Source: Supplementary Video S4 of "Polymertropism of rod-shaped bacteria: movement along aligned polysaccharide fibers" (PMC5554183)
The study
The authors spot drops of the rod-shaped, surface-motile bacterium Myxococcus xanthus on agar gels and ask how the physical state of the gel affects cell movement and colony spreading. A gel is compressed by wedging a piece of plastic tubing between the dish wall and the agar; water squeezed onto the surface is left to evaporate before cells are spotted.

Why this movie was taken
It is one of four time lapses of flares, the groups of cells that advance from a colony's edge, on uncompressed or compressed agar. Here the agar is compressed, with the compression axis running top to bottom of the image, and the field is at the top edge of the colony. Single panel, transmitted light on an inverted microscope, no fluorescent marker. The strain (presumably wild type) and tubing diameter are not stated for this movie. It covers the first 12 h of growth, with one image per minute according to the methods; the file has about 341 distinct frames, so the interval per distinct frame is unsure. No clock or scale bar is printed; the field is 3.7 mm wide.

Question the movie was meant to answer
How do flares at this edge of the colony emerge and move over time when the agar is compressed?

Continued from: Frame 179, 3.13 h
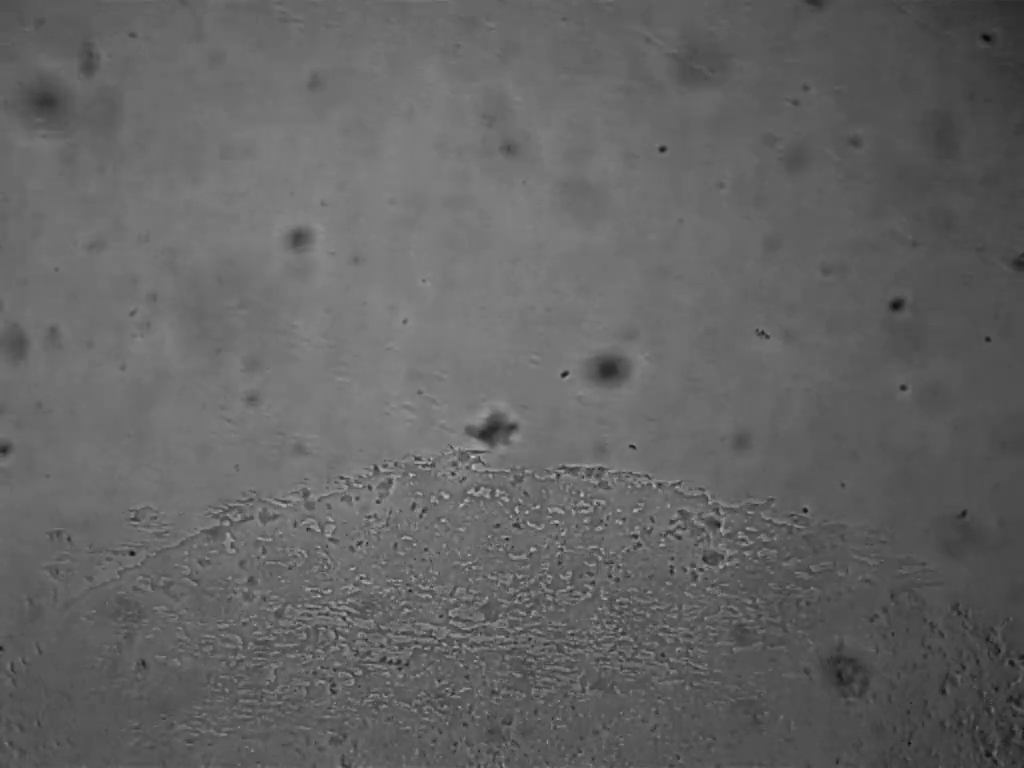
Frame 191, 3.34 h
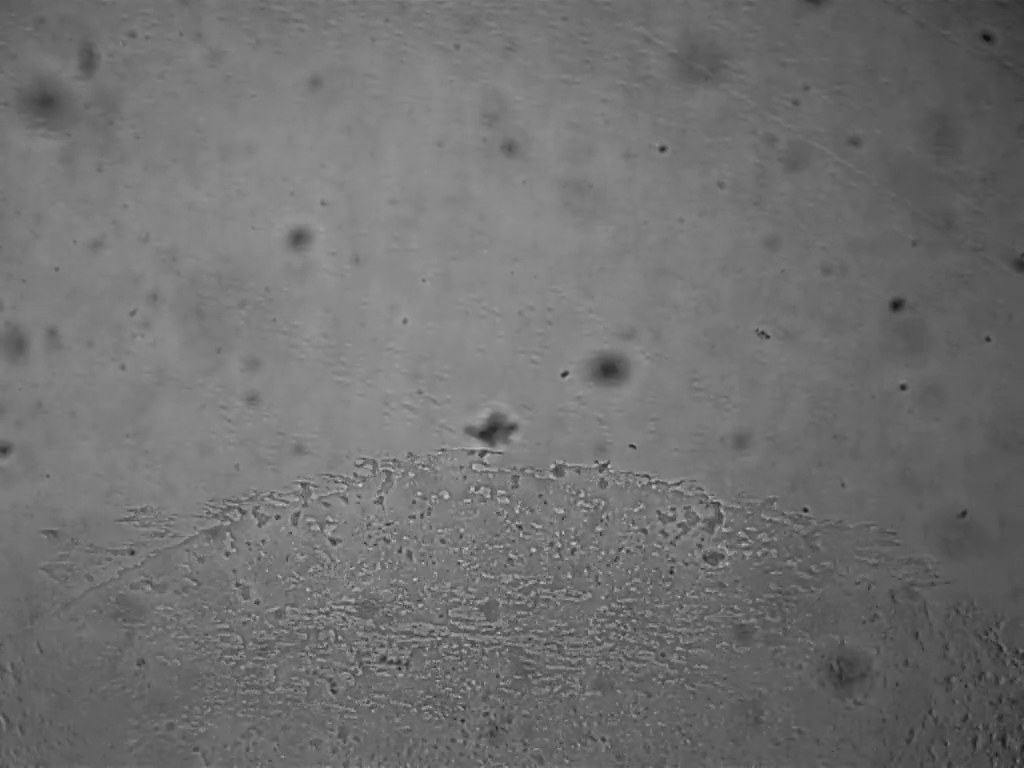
The colony keeps spreading along the gel's favoured axis, now in both directions. Over about 12 minutes, the streams on the right shoulder push their tips roughly 40-50 µm farther out, or 3-4 µm per minute, and stay narrow and parallel. On the left flank, sideways streaks lengthen away from the colony by a similar amount, while the top margin barely advances. Opposite movement on the two flanks argues against a one-way liquid flow and fits a gel that sets an axis rather than a direction. Slime laid by leading cells probably helps followers keep to these tracks.

Cells behind the front are still gathering as well as leaving. The sliver right of the top draws into small dark knots, while patches inside the right shoulder sharpen into dark, thick strands and lobes. My picture of mounds simply emptying as reservoirs was therefore too simple: adhesion and pili probably keep re-forming groups while others escape sideways.

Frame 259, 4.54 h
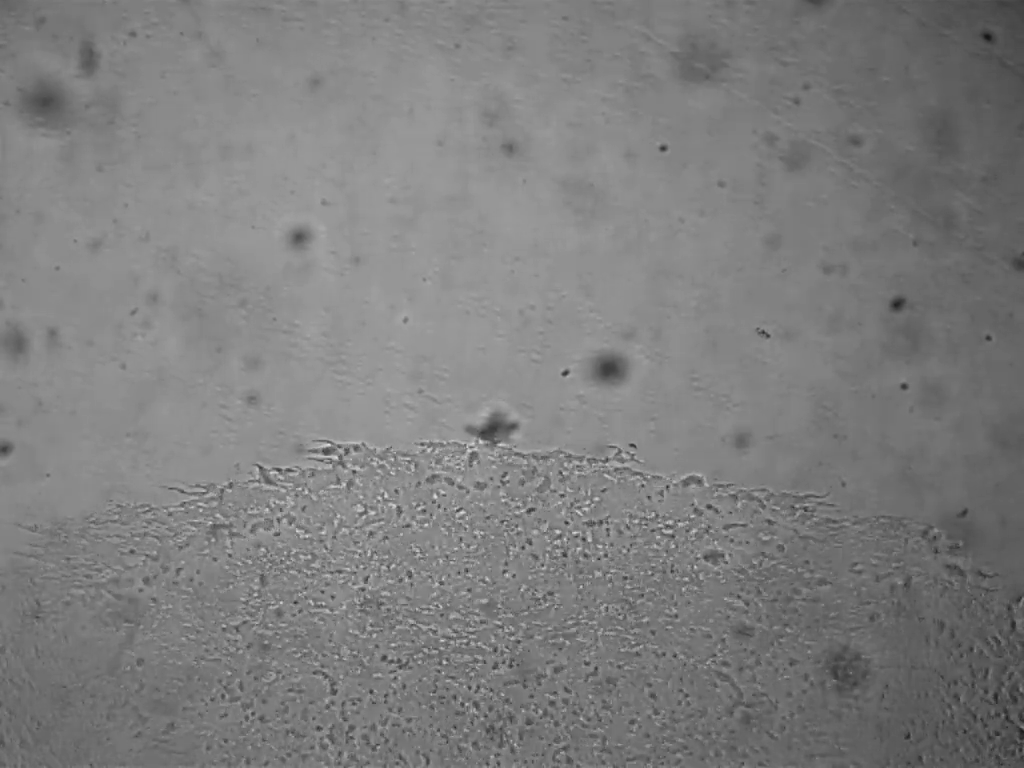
The colony is now widening along the gel's favoured axis, with streams leaving in opposite directions on its two sides. On the right shoulder, stream tips move about 160 µm farther out in 72 minutes. Left of the top, a flare with a frayed tip reaches a similar distance the other way. Both average just over 2 µm per minute, while the margin at the very top moves outward only about 30 µm. The shoulders do rise, and the left one buries the old edge, but mostly because streams starting higher on the curve slide sideways above it, giving the front a stepped outline. Cell growth is probably too slow to drive this; M. xanthus usually takes hours to double.

Toward the end, cells on the right gather into dark knots just behind the leading tips, perhaps as followers catch up. Inside the spot, sideways strands and large patches give way to many small clumps, probably still exchanging cells through adhesion and reversals.

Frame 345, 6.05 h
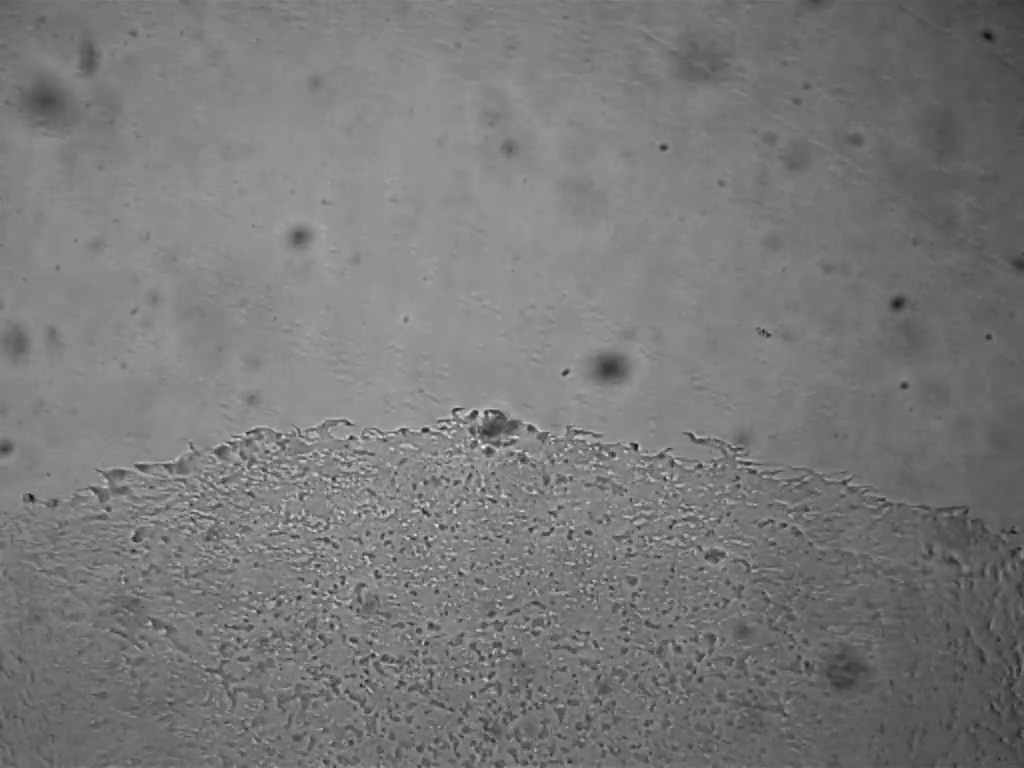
The flares are maturing from fine streams into thicker, cohesive groups while still sliding sideways. On the left shoulder, frayed streams become dark lobes with pointed tips that move away from the colony at about 2-4 µm per minute, as if followers were catching up with leaders, held together by adhesion and pili. As these flares overlap, the edge rises by about 130 µm.

The gel biases cells rather than confining them. Right of the top, a compact knot leaves the edge, climbs roughly 100 µm outward, then curls back toward the top as a hook. On the left, a short upright spur appears by about 5.5 h and bends into a sideways arch within half an hour. Both probably reflect cells drawn back to the favoured axis, though attraction to neighbours or old slime could also bend them.

The top is no longer nearly still: it creeps outward about 60-80 µm, far slower than the sideways flares, and its cells now surround the debris particle.

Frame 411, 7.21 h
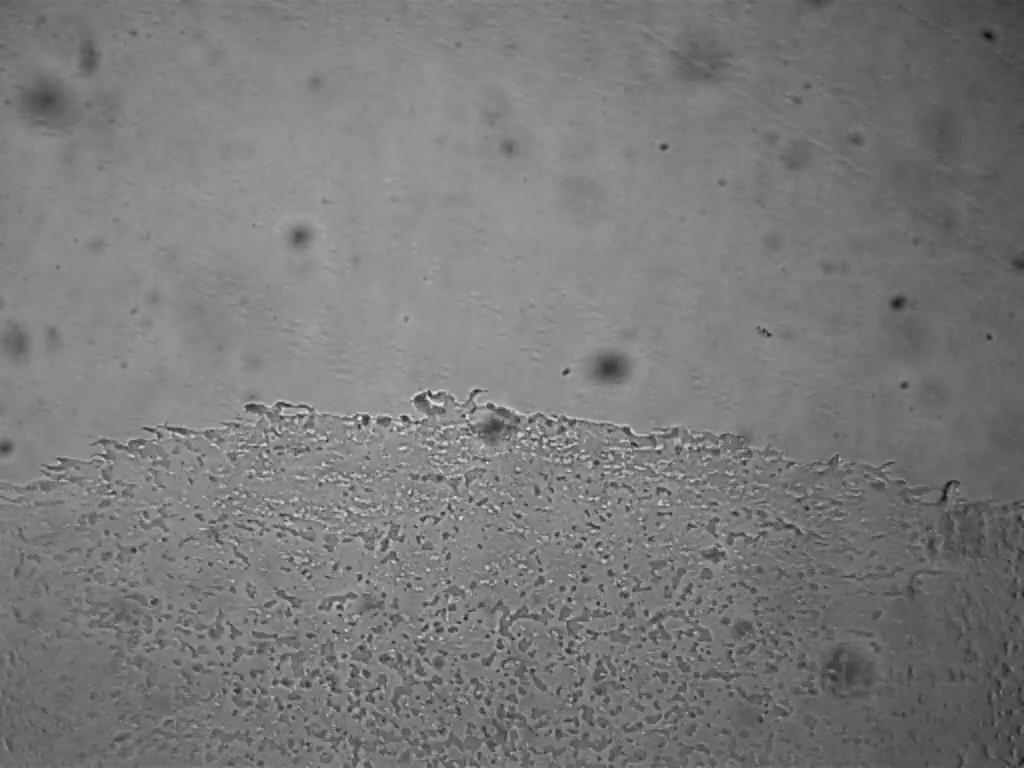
The colony still extends flares sideways, but each new layer also carries the edge outward. On the left shoulder, pointed lobes slide away at about 2 µm per minute and new ones form above them, so by the end many narrow, staggered tongues sit roughly 80-130 µm above the old margin. Outward growth here is probably repeated escape and sideways turning rather than a steady outward march.

Cells near the top show this turn. A spur left of the debris thickens into a blunt lobe that travels leftward about 150 µm while rising little, and ends as an open, C-shaped loop. Another stub on the left shoulder, upright at about 6.6 h, becomes a sideways flare trailing an arch. On the far right, however, a dark flare about 75 µm tall grows up from about 6.8 h and still stands mostly outward with a hooked tip, so the gel's bias is not absolute there.

Deep inside, clumps have only begun to coarsen, with patches on average about a tenth larger than at 6 h and somewhat fewer, perhaps as neighbours merge through pili and adhesion. Cells nearer the edge remain in sideways strands.

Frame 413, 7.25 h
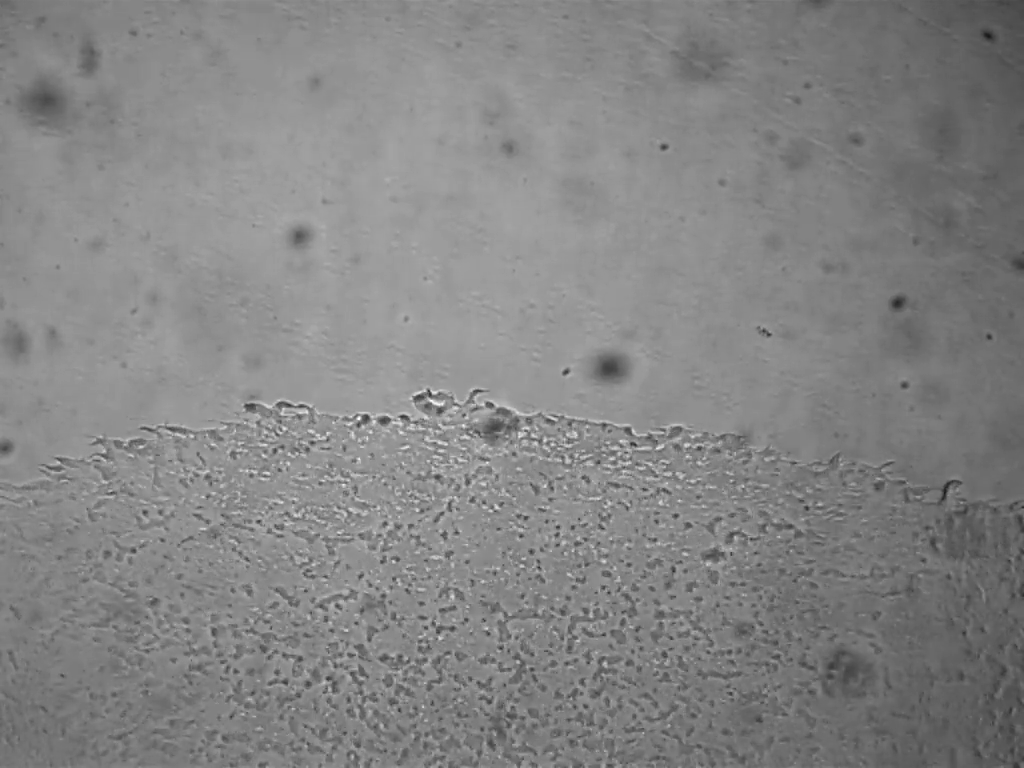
The colony holds its course: over about two minutes the left-shoulder flares keep their pointed, staggered order, and their tips shift away from the colony by at most around 10 µm. That direction fits continued sliding along the gel's favoured axis at a few micrometres per minute, but the step is too close to the resolution limit to measure a speed. The flare on the far right still stands mostly outward with its hooked tip pointing sideways, and the lobe left of the debris remains an open loop round a hollow centre, so neither group has visibly rearranged.

Deep inside, clumps keep nearly the same number and average size, as they should over two minutes at gliding speed. Slight changes in their outlines come with softer image detail and give no evidence that groups merged or broke up.

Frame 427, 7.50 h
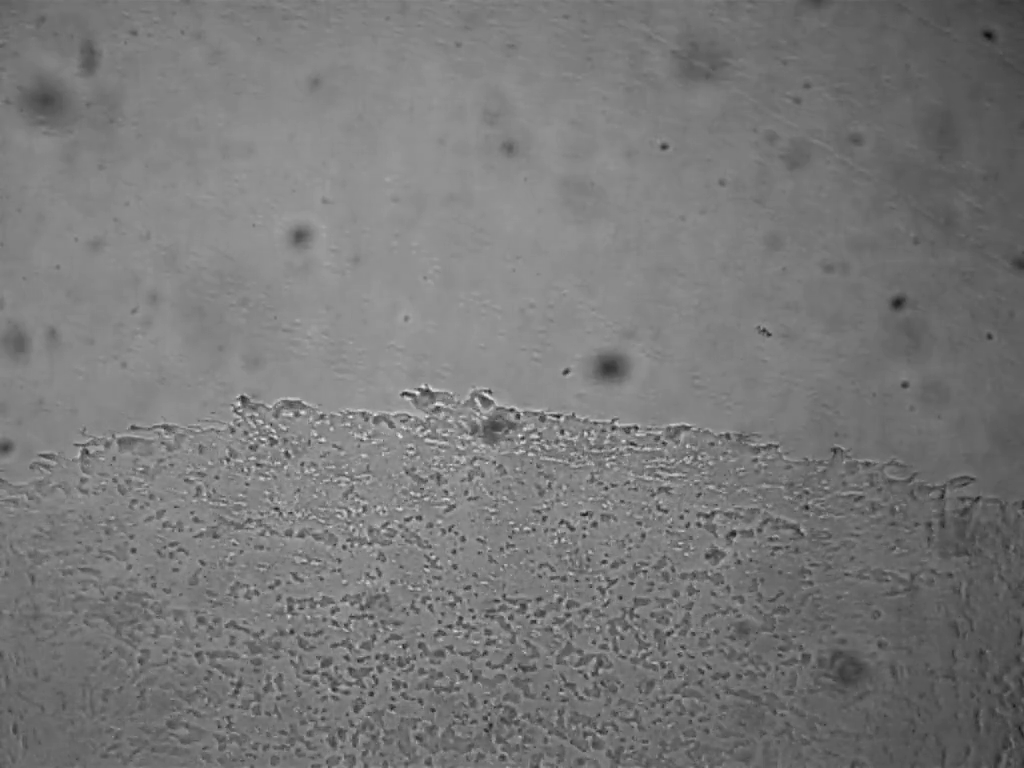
The colony's flares keep sliding along the gel's favoured axis, and the best exception to that rule is now conforming. The flare on the far right, which stood mostly outward, is already leaning over by about 7.36 h and lies as a flattened loop pointing away from the colony from about 7.43 h. Outward escape there was therefore a phase rather than a lasting failure of guidance. Cells probably realign as they meet gel texture or neighbours, though I cannot see individual rods.

On the left shoulder, a leading tip moves roughly 50 µm away from the colony, and the lobe left of the debris fills its hollow and extends about 40 µm the same way, giving 2-4 µm per minute. The arch nearby closes into a lens-shaped lobe, as if cells turned back or followers filled beneath it. A small spur still stands outward on the right shoulder.

Deep inside, clumps change little in number or size, so whatever coarsening is under way there is slower than the turning of a single flare.

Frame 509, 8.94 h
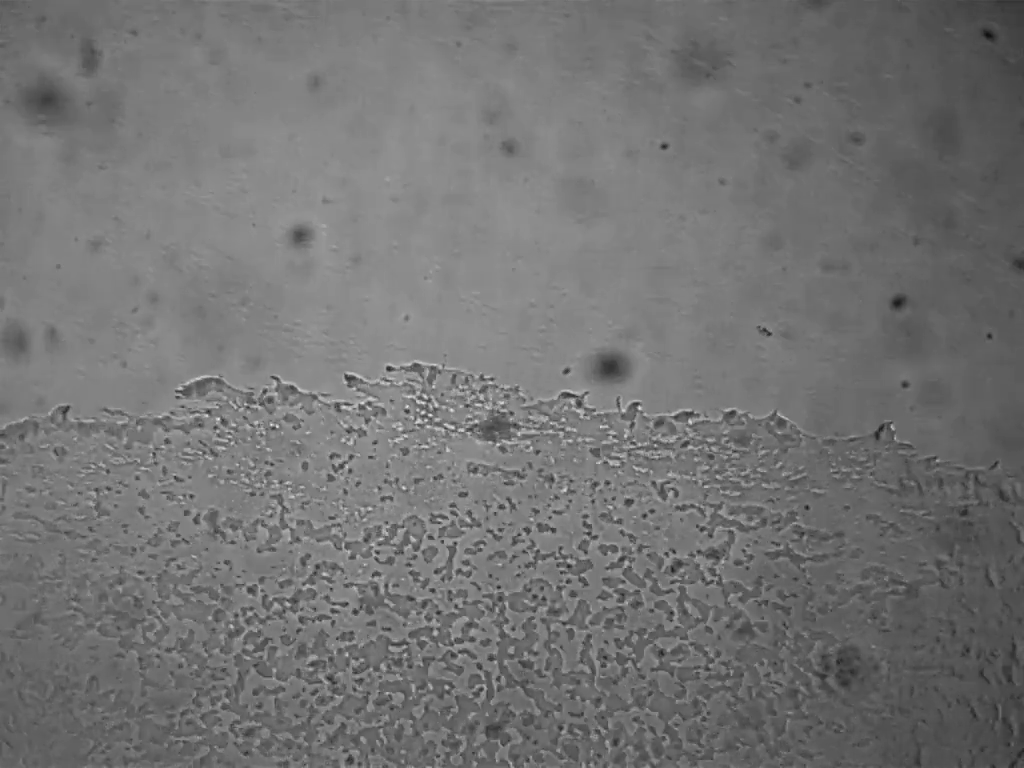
The colony keeps extending flares sideways, and they hold their direction for much longer than a single rod usually does. On the left shoulder, the leading flare travels about 200-230 µm away from the colony in 86 minutes, and the lobe left of the debris moves about 200 µm. Both average roughly 2.5 µm per minute without visibly turning back. Since individual rods probably reverse every several minutes, followers on shared slime may replace cells that fall back, biasing the group's net movement.

Above that second lobe, cells escape outward by about 7.7 h and then slide left too, adding a layer and lifting the front there by about 100 µm. The left flank rises about 200 µm as higher flares pass over it. On the right shoulder, the edge rises less, and several short hooks and a dark upright stub stand outward, so guidance there remains incomplete.

Deep inside, small clumps progressively enlarge and join into lobed, branching patches: their average area nearly doubles while their number falls by about a quarter, as expected if groups merge, though growth or flattening could add to it. The strands there have also lost almost all sideways order, so merging groups no longer follow the gel's axis.

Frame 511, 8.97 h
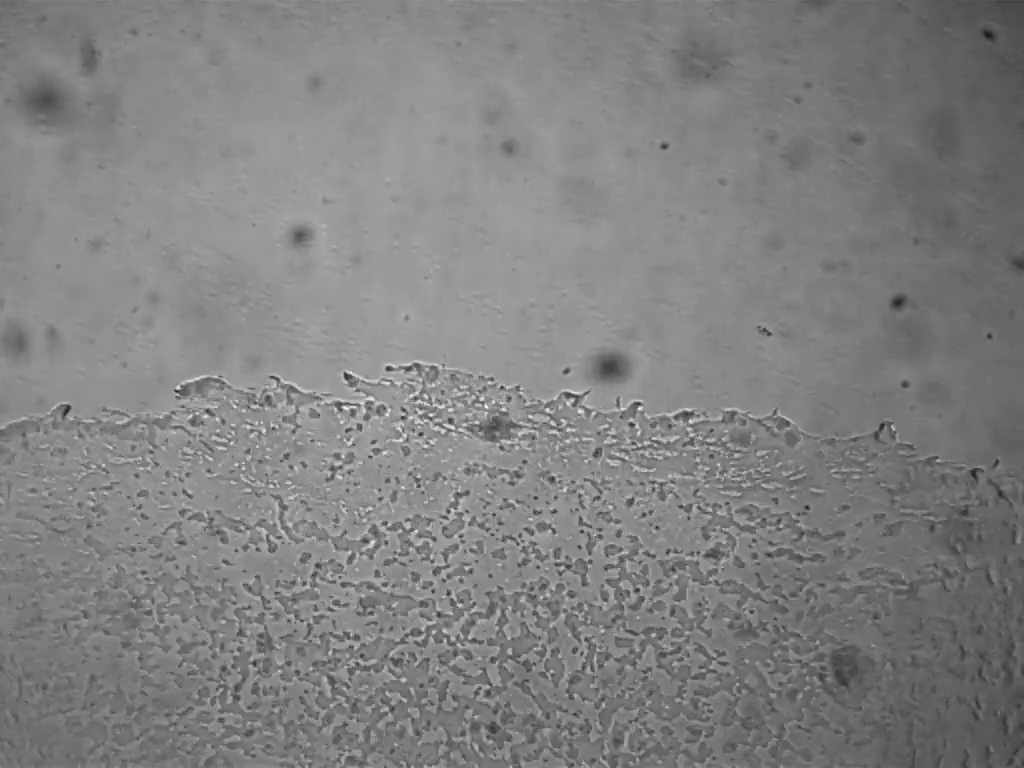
The colony holds its arrangement, as it should over about two minutes: at the roughly 2.5 µm per minute measured before, a flare should slide only about 5 µm, little more than one resolvable step. The leading left-shoulder flare, the lobe left of the debris and the layer above it keep their tips in place within that limit, so cells there may well still be gliding. On the right shoulder, the hooks and the dark upright stub still stand outward, so cells there have not yet turned onto the gel's favoured axis. A dark knot beside the far-right spur looks newly distinct, but sharper detail probably explains it.

Deep inside, the lobed, branching patches keep the same size to within a few per cent even though the image sharpens. Their enlargement over the past hour and a half is therefore a real change in how the cells are grouped, not a product of image quality.

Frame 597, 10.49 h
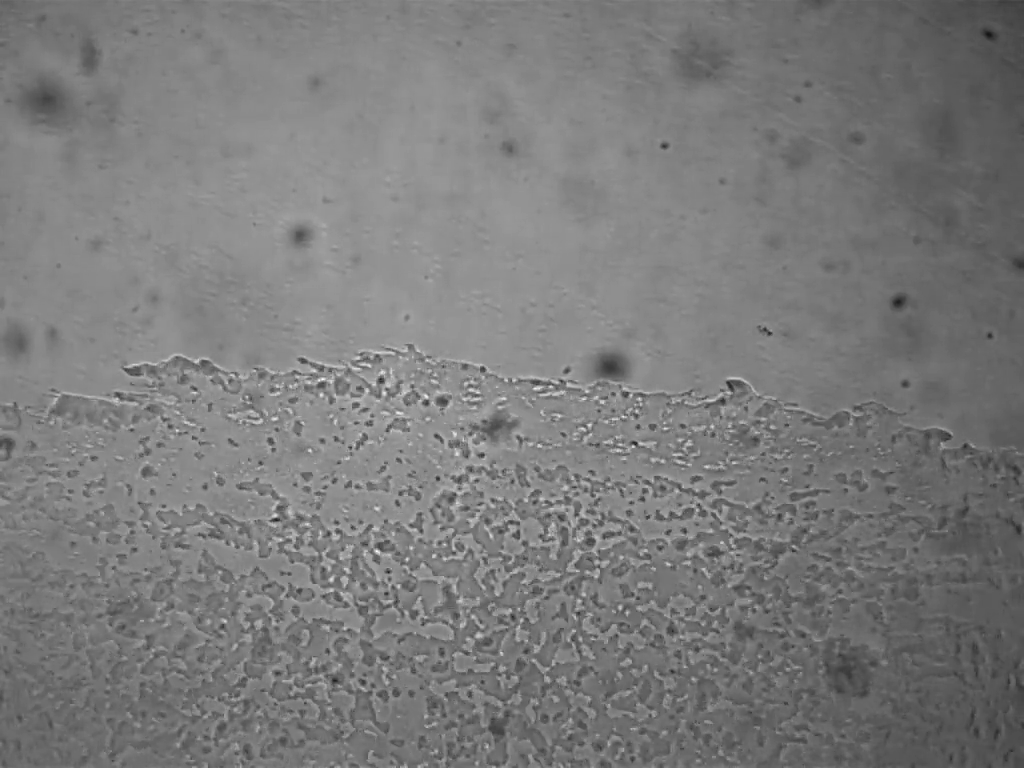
The colony keeps spreading sideways, but its flares stall and re-form rather than glide steadily. The upper left-shoulder lobe nets about 185 µm away from the colony, near 2 µm per minute. Its cells draw into a blunt knob around 9.5-9.7 h, nearly stop, then stretch into a pointed tip and resume at 2-3 µm per minute. Leaders probably reversed or piled up until followers caught up, with adhesion and pili keeping them together.

On the right, the far spur stands taller at 9.5 h, then cells string out away from the colony as dark knots and settle into a flattened lobe. Hooks nearer the top merge into a smoother edge, which rises about 60 µm, although a new dark hook stands farther right. Outward escape still usually ends in sideways alignment.

Deep inside, coarsening slows: the branched patches become slightly fewer but on average no larger, and their strands keep almost no sideways order. One upright strand persists until 10.2 h before shortening, so guidance is weaker within established groups.

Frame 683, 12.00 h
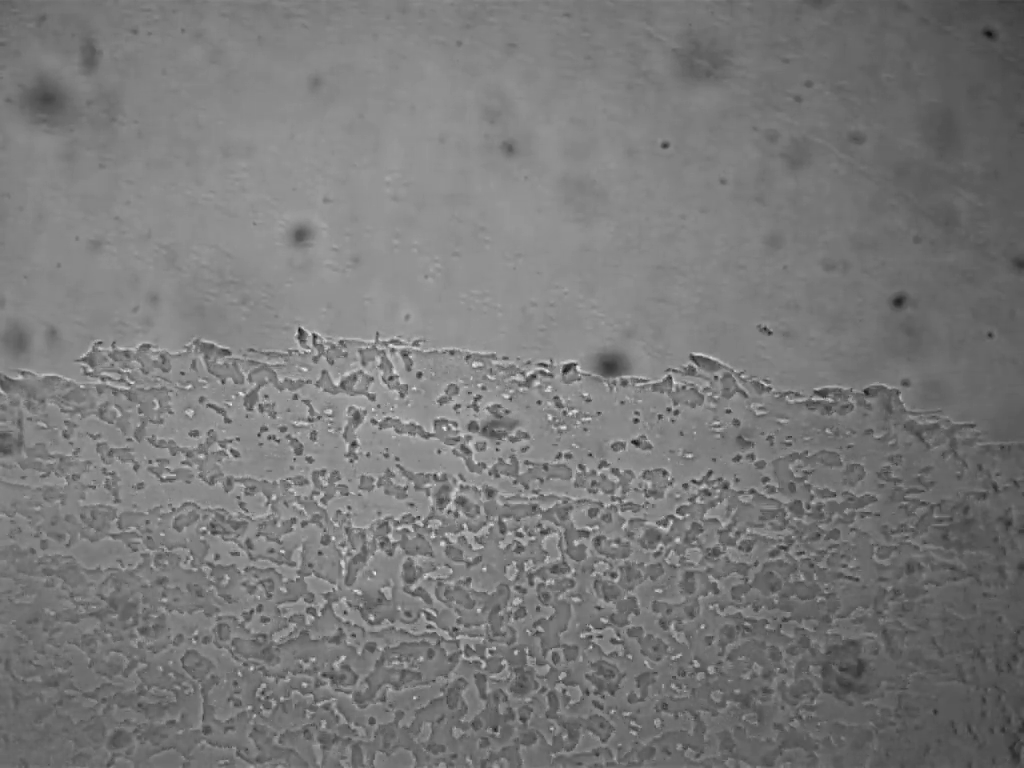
The colony ends the movie still spreading along the gel's favoured axis, with group direction open to change. On the left shoulder, the upper lobe advances about 105 µm in 45 minutes, then slows to roughly 1 µm per minute or less as its pointed tip becomes blunt and frayed, probably as leaders reverse or scatter. The flare below keeps sliding at about 2.5 µm per minute and leaves the field. A flare nearer the top moves some 200 µm left, then raises a dark outward spur.

Right of the top, the hook curls into a loop by 11.0 h and re-forms as a pointed flare aimed leftward, sliding along the front toward the colony's top. So the gel seems to set an axis, not a direction away from the colony. Repeated layering lifts most of the edge by 20-90 µm, and parts of the left flank by more than 100 µm.

Inside, patches continue to coarsen slowly, becoming about a tenth fewer, probably through adhesion, pili and some growth. Short upright strands still form, so local contacts can override the gel's bias.

